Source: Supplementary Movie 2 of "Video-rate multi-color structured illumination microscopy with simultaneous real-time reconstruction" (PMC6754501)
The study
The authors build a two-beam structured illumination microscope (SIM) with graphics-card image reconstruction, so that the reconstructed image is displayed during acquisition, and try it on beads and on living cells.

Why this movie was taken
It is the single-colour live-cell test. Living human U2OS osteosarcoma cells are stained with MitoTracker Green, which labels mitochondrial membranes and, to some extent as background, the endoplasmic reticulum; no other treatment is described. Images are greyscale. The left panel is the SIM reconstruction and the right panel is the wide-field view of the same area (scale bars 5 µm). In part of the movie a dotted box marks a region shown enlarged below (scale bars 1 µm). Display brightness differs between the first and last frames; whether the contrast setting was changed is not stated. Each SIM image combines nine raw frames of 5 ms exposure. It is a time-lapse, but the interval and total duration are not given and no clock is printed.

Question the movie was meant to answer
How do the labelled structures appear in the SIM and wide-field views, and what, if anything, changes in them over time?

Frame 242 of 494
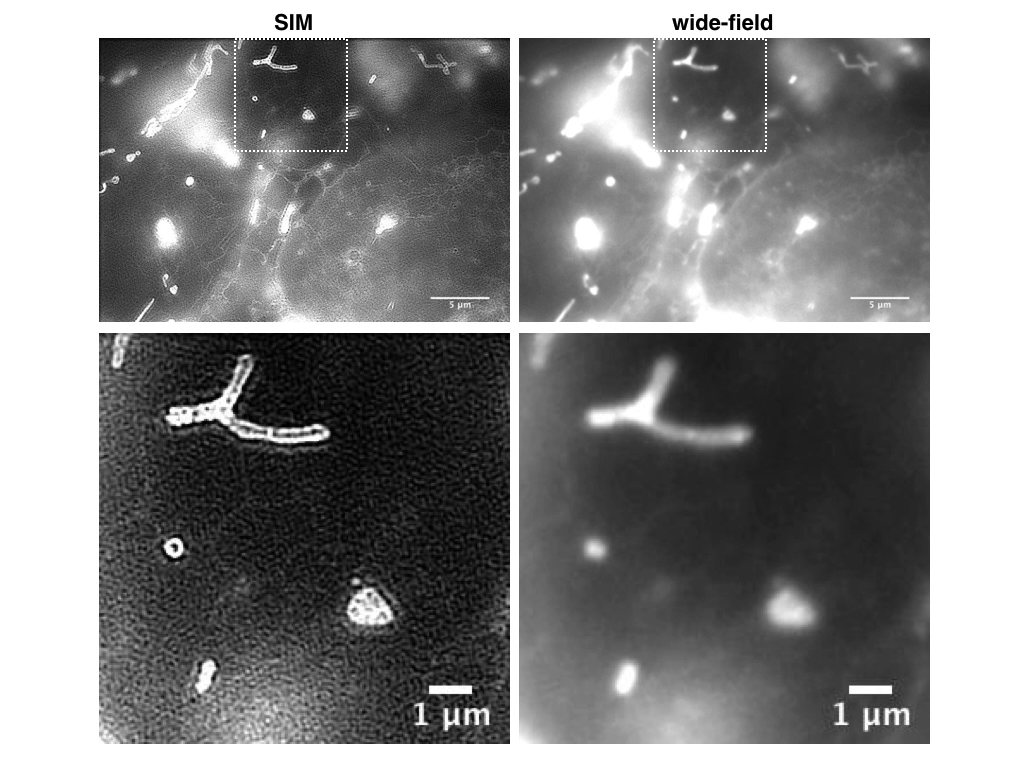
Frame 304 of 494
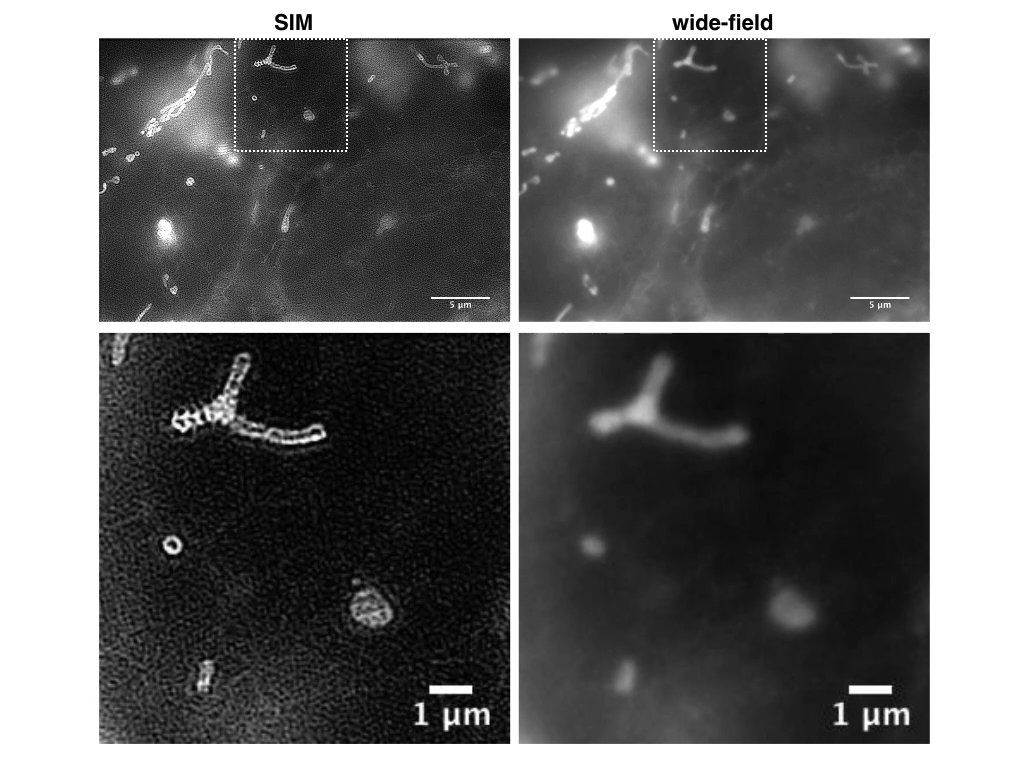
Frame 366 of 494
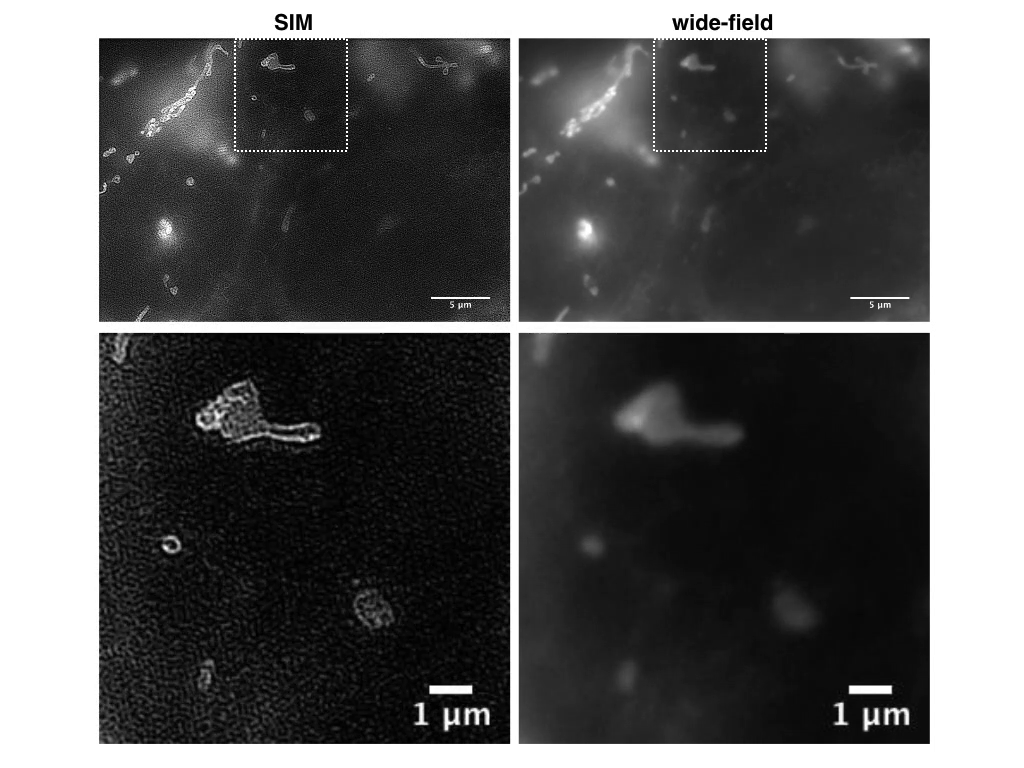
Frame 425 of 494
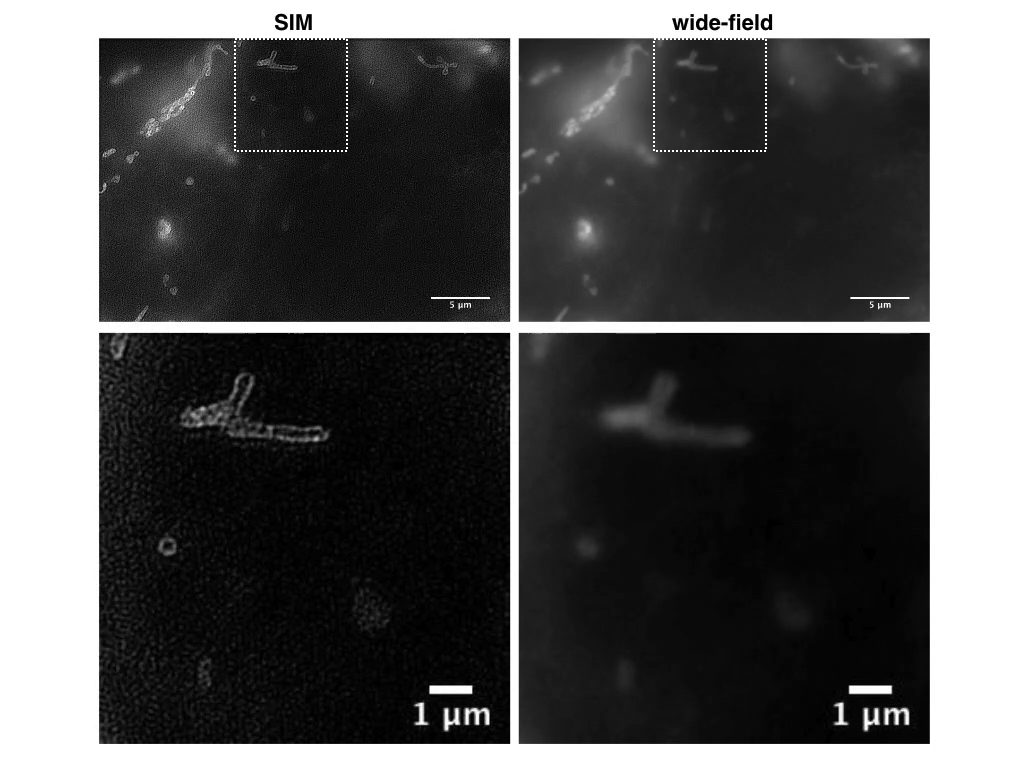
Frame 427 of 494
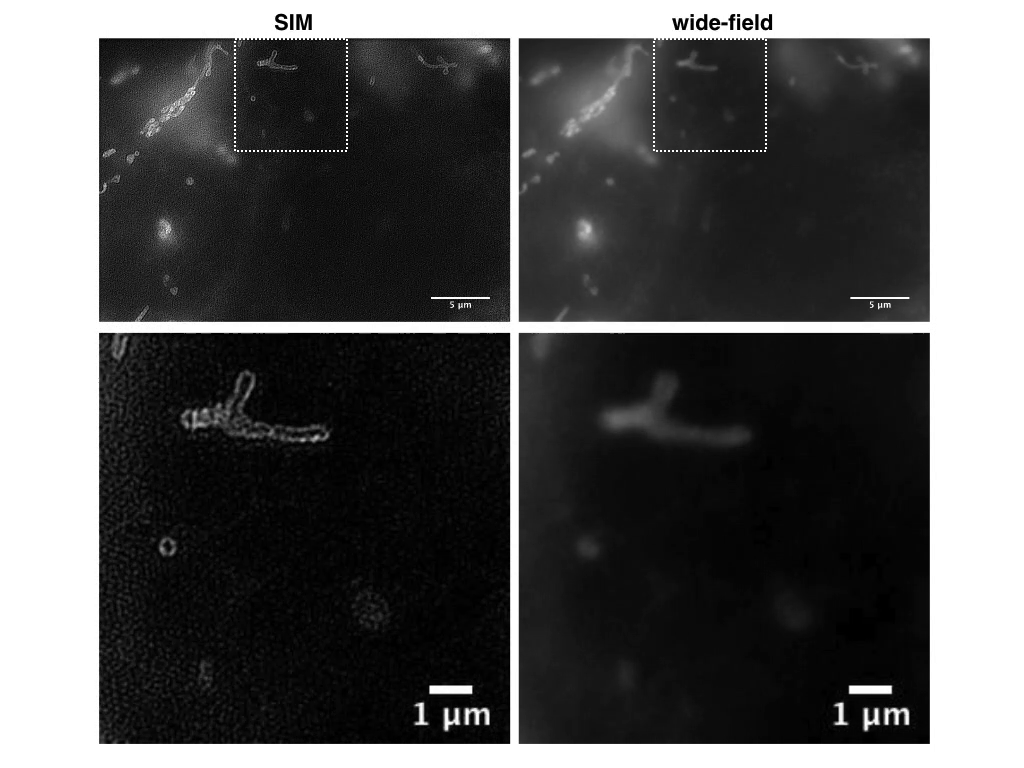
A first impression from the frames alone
One mitochondrion changes from branched tube to sheet-like body and back to branched tube, without visibly dividing. Seen: the Y has three tubular arms at frame 310. The angles at its branch point fill in through frames 324 and 339. It is a broad, angular body with one remaining thin arm at frames 353 to 381, and three arms are back by frames 409 to 425. Wide-field shows one continuous object throughout. The ring, rod and corner mitochondrion stay put and sharp, so drift or focus change is an unlikely cause. Known: light stress usually shortens or rounds mitochondria. Inference: angular corners and low wide-field signal per area fit flattening of the branch into a sheet better than spherical swelling. Reversal during continued illumination and dye loss is not what simple progressive photodamage predicts. Transient swelling, calcium or potential flickers, and changing cytoskeletal or ER pull remain possible.

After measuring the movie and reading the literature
Branched mitochondrion briefly spreads into a flat web
In one living human cancer cell, one Y-shaped mitochondrion filled in the angle between its arms to become a broad, flat-looking patch and then drew most of the way back into three arms within a few seconds, with nearly unchanged apparent area and dye content.

The tests this claim most needs, depth imaging and any probe of cause, cannot be run on this movie. What can be tested is one event: 1 of 2 followable branched mitochondria, one cell area, one movie.

That event is real. Of 494 frames, 57 distinct images carry the time course. The thin Y starts to fill at the angle between its top and right arms near frame 320, is a broad angular body with one spared arm at about 341-382, and shows three arms again by 406-430, in SIM and wide-field alike. Fig. 5b shows the onset at 115 ms spacing; a comb-striped arm matches frame 324 by eye. If that spacing holds, filling took about one second and the cycle about 3.7 s; the movie has no clock.

Greatest width rises from 0.80 to 1.24 um and returns to 0.72 um while the spared arm stays near 0.5 um. Projected area changes by -2 to +11% depending on method. Signal relative to the spared arm is 247, 247 and 250 before, during and after, but relative to the ring it rises about 12%. The ring barely moves and keeps its dark centre, so focus shift is not the cause.

Rounding a tube into a sphere should lose projected area; flattening need not. Most of the body is only 1.2-1.3 times thin-arm brightness, near a model slab and below a filled sphere, though a hollow shell would also be dim. Averaged SIM images show a rimmed, evenly filled web without internal arm walls, although they resolve both walls of the spared arm; the authors' denoised panel agrees at onset. A flat web is the best reading (about 0.75). The left end stays twice arm brightness and looks folded, so only part of the body is web.

Corrections to the first reader: recovery is partial, since the left arm ends shorter and thicker; reversal does not exclude a light effect; the trigger is untested. The second branched mitochondrion moves its arms but forms no web by eye; my attempt to measure it failed as signal faded.

The paper prints the onset and says 'dynamics', without describing or measuring the flattening and return. The nearest paper opened reports uncoupled mitochondria rounding into indented or discoid forms over tens of seconds to minutes; others cover photo-oxidative swelling and membrane-area theory. What remains new is a single rapid, largely reversible web at a branch, not found in ten abstract-level searches and not testable in the other two movies.

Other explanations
1. Side-by-side folding or zippering of separate arms in one plane, about 0.1 for the web itself. For: conserves area and brightness, starts at the branch point, and the left end does look folded. Against: no internal arm walls in averaged SIM.
2. Spherical or matrix swelling, about 0.07. For: strong illumination, and area up to 9-11% larger by some measures. Against: dim interior, angular outline, return. Modest swelling together with flattening is not excluded.
3. Tilt relative to the focal plane, about 0.03. Against: it should shorten and brighten, not fill the angle with dim material; the spared arm stays sharp.
4. A second mitochondrion passing over, about 0.02. For: about 12% rise relative to the ring. Against: no rise relative to its own arm in the broad phase, and no object seen arriving or leaving.
5. Drift, focus, bleaching, scaling or reconstruction artefact, about 0.03. Against: same change in wide-field, stable ring. The comb on the left arm (frames 303, 324) is probably motion artefact.
Triggers compatible with the above and not tested: light stress, depolarisation, calcium, cytoskeletal or ER pull. Reversal does not exclude a transient light effect.

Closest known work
Nearest, PMC5762872 (passages read): uncoupled mitochondria shorten from tubes to indented spheroids without fission, including discoidal and cup shapes by volume EM. Same: tube to broad form without division. Differs: CCCP, tens of seconds to minutes, globular, no spontaneous return in the passages read.
PMC10691360 (passages read): fast SIM, MitoTracker Green, HeLa; fluctuations, then swelling and shortening after about 50-75 s with a photosensitiser; controls unchanged at 60 s. Same: dye, method, light. Differs: slower, photosensitised; a reversible flat web at a branch was not found in the passages read.
PMC12211560 (passages read): area-difference model; theory allows oblate flattening. Differs: sphere-tube transitions, unbranched.
PMC9010340 (not opened): giant plant mitochondria with sheet structures, static EM.
Left as new: the few-second, largely reversible web at a branch, n = 1.

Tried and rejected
Focus or drift (ring); passing mitochondrion (signal ratios); threshold dependence; repeated frames; internal arm walls searched for in averaged SIM and not found. Failed measurement: width of the second branched mitochondrion. The first attempt was badly scaled; the second recovers the Y's broadening (0.60 -> 1.11 -> 0.73 um) but for the second mitochondrion gives rising, noisy values (0.47 -> 1.01 +/- 0.24 um) as signal fades and loops get filled in, so it is not a valid negative control. Only the visual comparison is used, and my earlier wording that its outline stays constant was wrong: its arms move.

